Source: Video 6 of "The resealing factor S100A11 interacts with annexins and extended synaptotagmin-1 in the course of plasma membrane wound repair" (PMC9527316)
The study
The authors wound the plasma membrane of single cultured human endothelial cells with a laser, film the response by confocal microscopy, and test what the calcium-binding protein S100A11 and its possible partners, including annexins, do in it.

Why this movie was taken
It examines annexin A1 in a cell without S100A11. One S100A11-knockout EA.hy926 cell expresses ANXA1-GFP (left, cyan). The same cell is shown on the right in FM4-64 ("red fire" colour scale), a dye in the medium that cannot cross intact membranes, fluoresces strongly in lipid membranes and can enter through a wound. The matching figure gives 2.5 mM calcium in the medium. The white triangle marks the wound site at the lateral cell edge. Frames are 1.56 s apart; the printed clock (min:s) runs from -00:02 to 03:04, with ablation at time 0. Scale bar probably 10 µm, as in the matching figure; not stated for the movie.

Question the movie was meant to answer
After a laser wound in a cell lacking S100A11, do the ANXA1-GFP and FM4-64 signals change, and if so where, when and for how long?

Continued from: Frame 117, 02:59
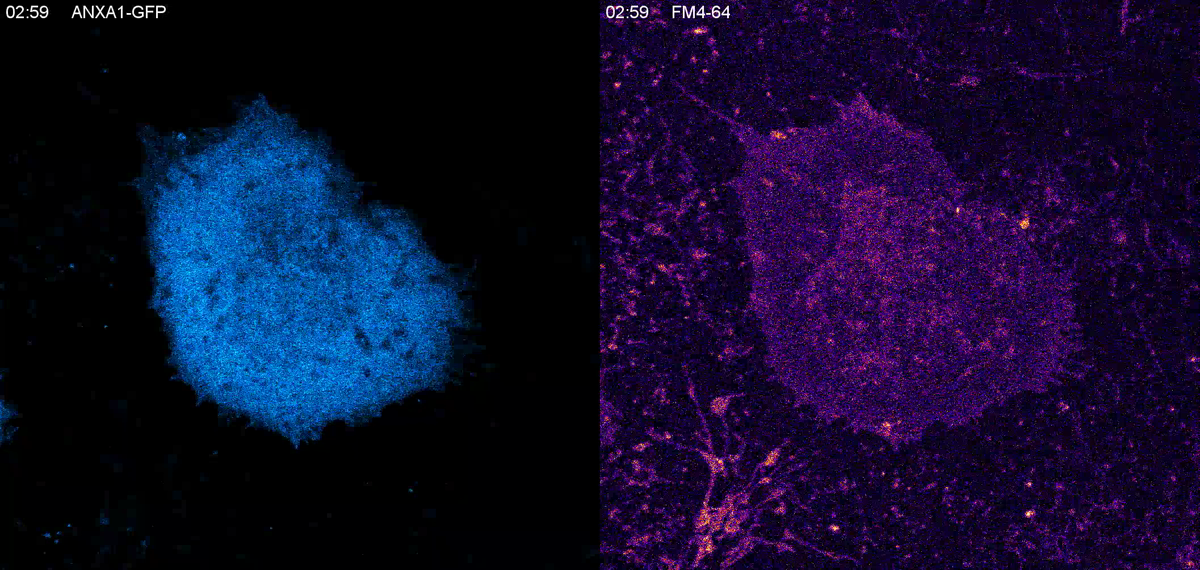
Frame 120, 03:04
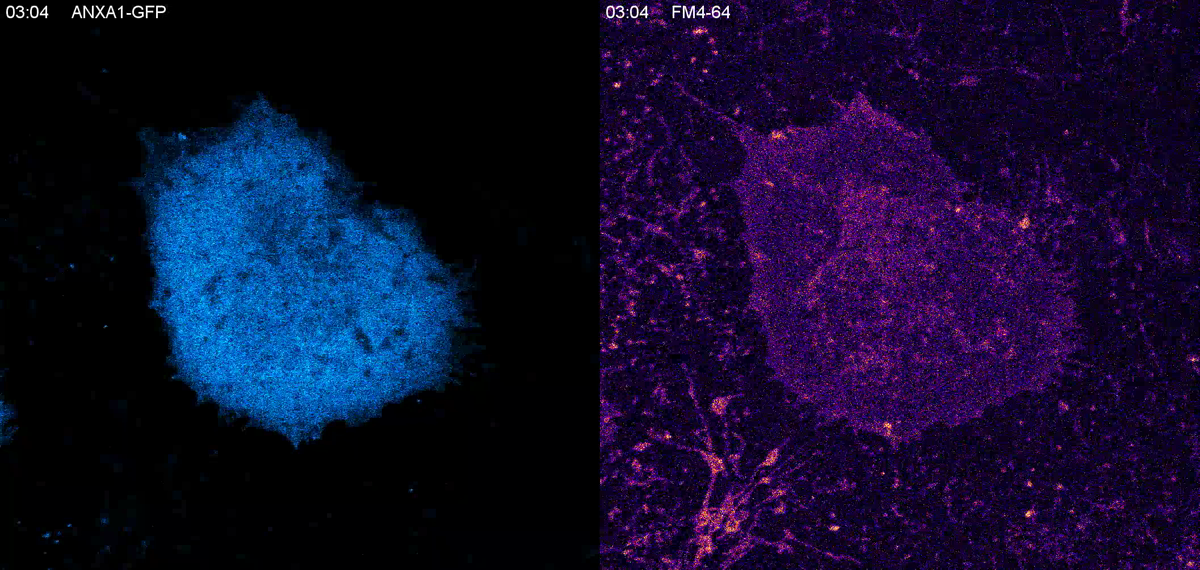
The cell does not visibly change over these last five seconds. Annexin A1 stays soluble, with no ANXA1-GFP gathering at the wounded edge, and the FM4-64 clump stays at the rim without spreading inward. The annexin-poor strip and its small bead remain in place, and the slight differences in the bead and in the organelle-sized dark spaces are no larger than frame-to-frame noise. The recording therefore ends with the cell still spread and still holding its soluble annexin, which fits a resealed membrane with calcium back near resting levels, though neither calcium nor the seal was measured directly.

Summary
Calcium outside the cell is far higher than inside, so a membrane tear admits the signal that makes soluble annexin A1 bind inner-leaflet phospholipid. In this S100A11-knockout cell, ANXA1-GFP was cytoplasmic at -00:02. By 00:01 it formed a band just inside the wounded edge, which retreated outward and along the margin into a patch at the rim by 00:04. The patch was a small focus at 00:07 and gone by 00:10, probably because calcium fell as the leak narrowed or closed. FM4-64 brightened at the wound by 00:01, reached about its full extent by 00:05, held until about 00:25, then shrank to mainly one clump by 01:25, about a quarter of its earlier area, which remained at 03:04. Dye did not spread inward, annexin A1 did not regather, and the cell stayed spread, so resealing is probable but unmeasured.

The margin at the wound was thin before injury. Cytoplasm filled much of it by 00:21, then withdrew; the thin strip regained about its original extent near 01:02 and ended roughly a quarter larger. Most of the later thinning is therefore a return, with a smaller further retraction or flattening.

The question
Yes, both signals change, and both at the wounded edge. ANXA1-GFP rises within about one frame of ablation (00:01), moves to the rim by 00:04, and its main patch is gone by 00:10; a tiny bead, no brighter than deeper cytoplasm, remains to 03:04. FM4-64 rises by 00:01, is near its full extent from about 00:05 to 00:25, declines by 01:25, and persists as a small clump to the end. The movie answers clearly where and when for this cell, and how long for the main annexin patch. It answers only partly for FM4-64, whose signal outlasts the recording, because dye in membrane is not a direct readout of an open wound.

The study's other movies give the missing comparison. In a knockout cell without added ANXA1, interior FM4-64 rises about 1.3-fold by 00:05 and 2.5-fold by three minutes; in a knockout cell expressing ANXA2-GFP it rises about 1.5-fold by the end. In a wild-type cell it stays within about 10%, with dye confined to a rim deposit. The cell here, which shows no rise, resembles the wild type. That fits the authors' caption, which says ANXA1 rescues the repair defect, but these are single cells with wounds that may differ in size.

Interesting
1. Annexin A1 bound first inward of the rim (00:01), then nearer it (00:04), the band retreating at roughly 1 µm/s (scale bar taken as 10 µm). FM4-64-labelled structures just behind it stayed still, which favours a contracting calcium zone over bulk pulling, but sliding of the surface membrane is not excluded. The shift is clear, its cause moderately so. Faster imaging with a calcium sensor and a plasma membrane marker, plus a calcium-binding mutant of annexin A1, would separate these.

2. Thin processes beside the wound, visible with FM4-64 before wounding, gain ANXA1-GFP at about 00:06, as the patch condenses beside them, and lose most of it by about 01:00. Calcium may have entered these retraction fibre-like processes, or cytoplasm may have been pushed into them as it filled the margin. The timing is clear, the mechanism unknown. Soluble mCherry beside ANXA1-GFP would distinguish filling from binding.

3. The ANXA1-GFP bead stays within 1 µm of the last FM4-64 clump to 03:04. Its brightness, about three quarters of the deeper cytoplasm, needs nothing more than trapped cytoplasm, though bound annexin on repair debris remains possible. Its persistence is clear, its nature unknown. Photobleaching recovery, calcium chelation and correlative electron microscopy could test this.

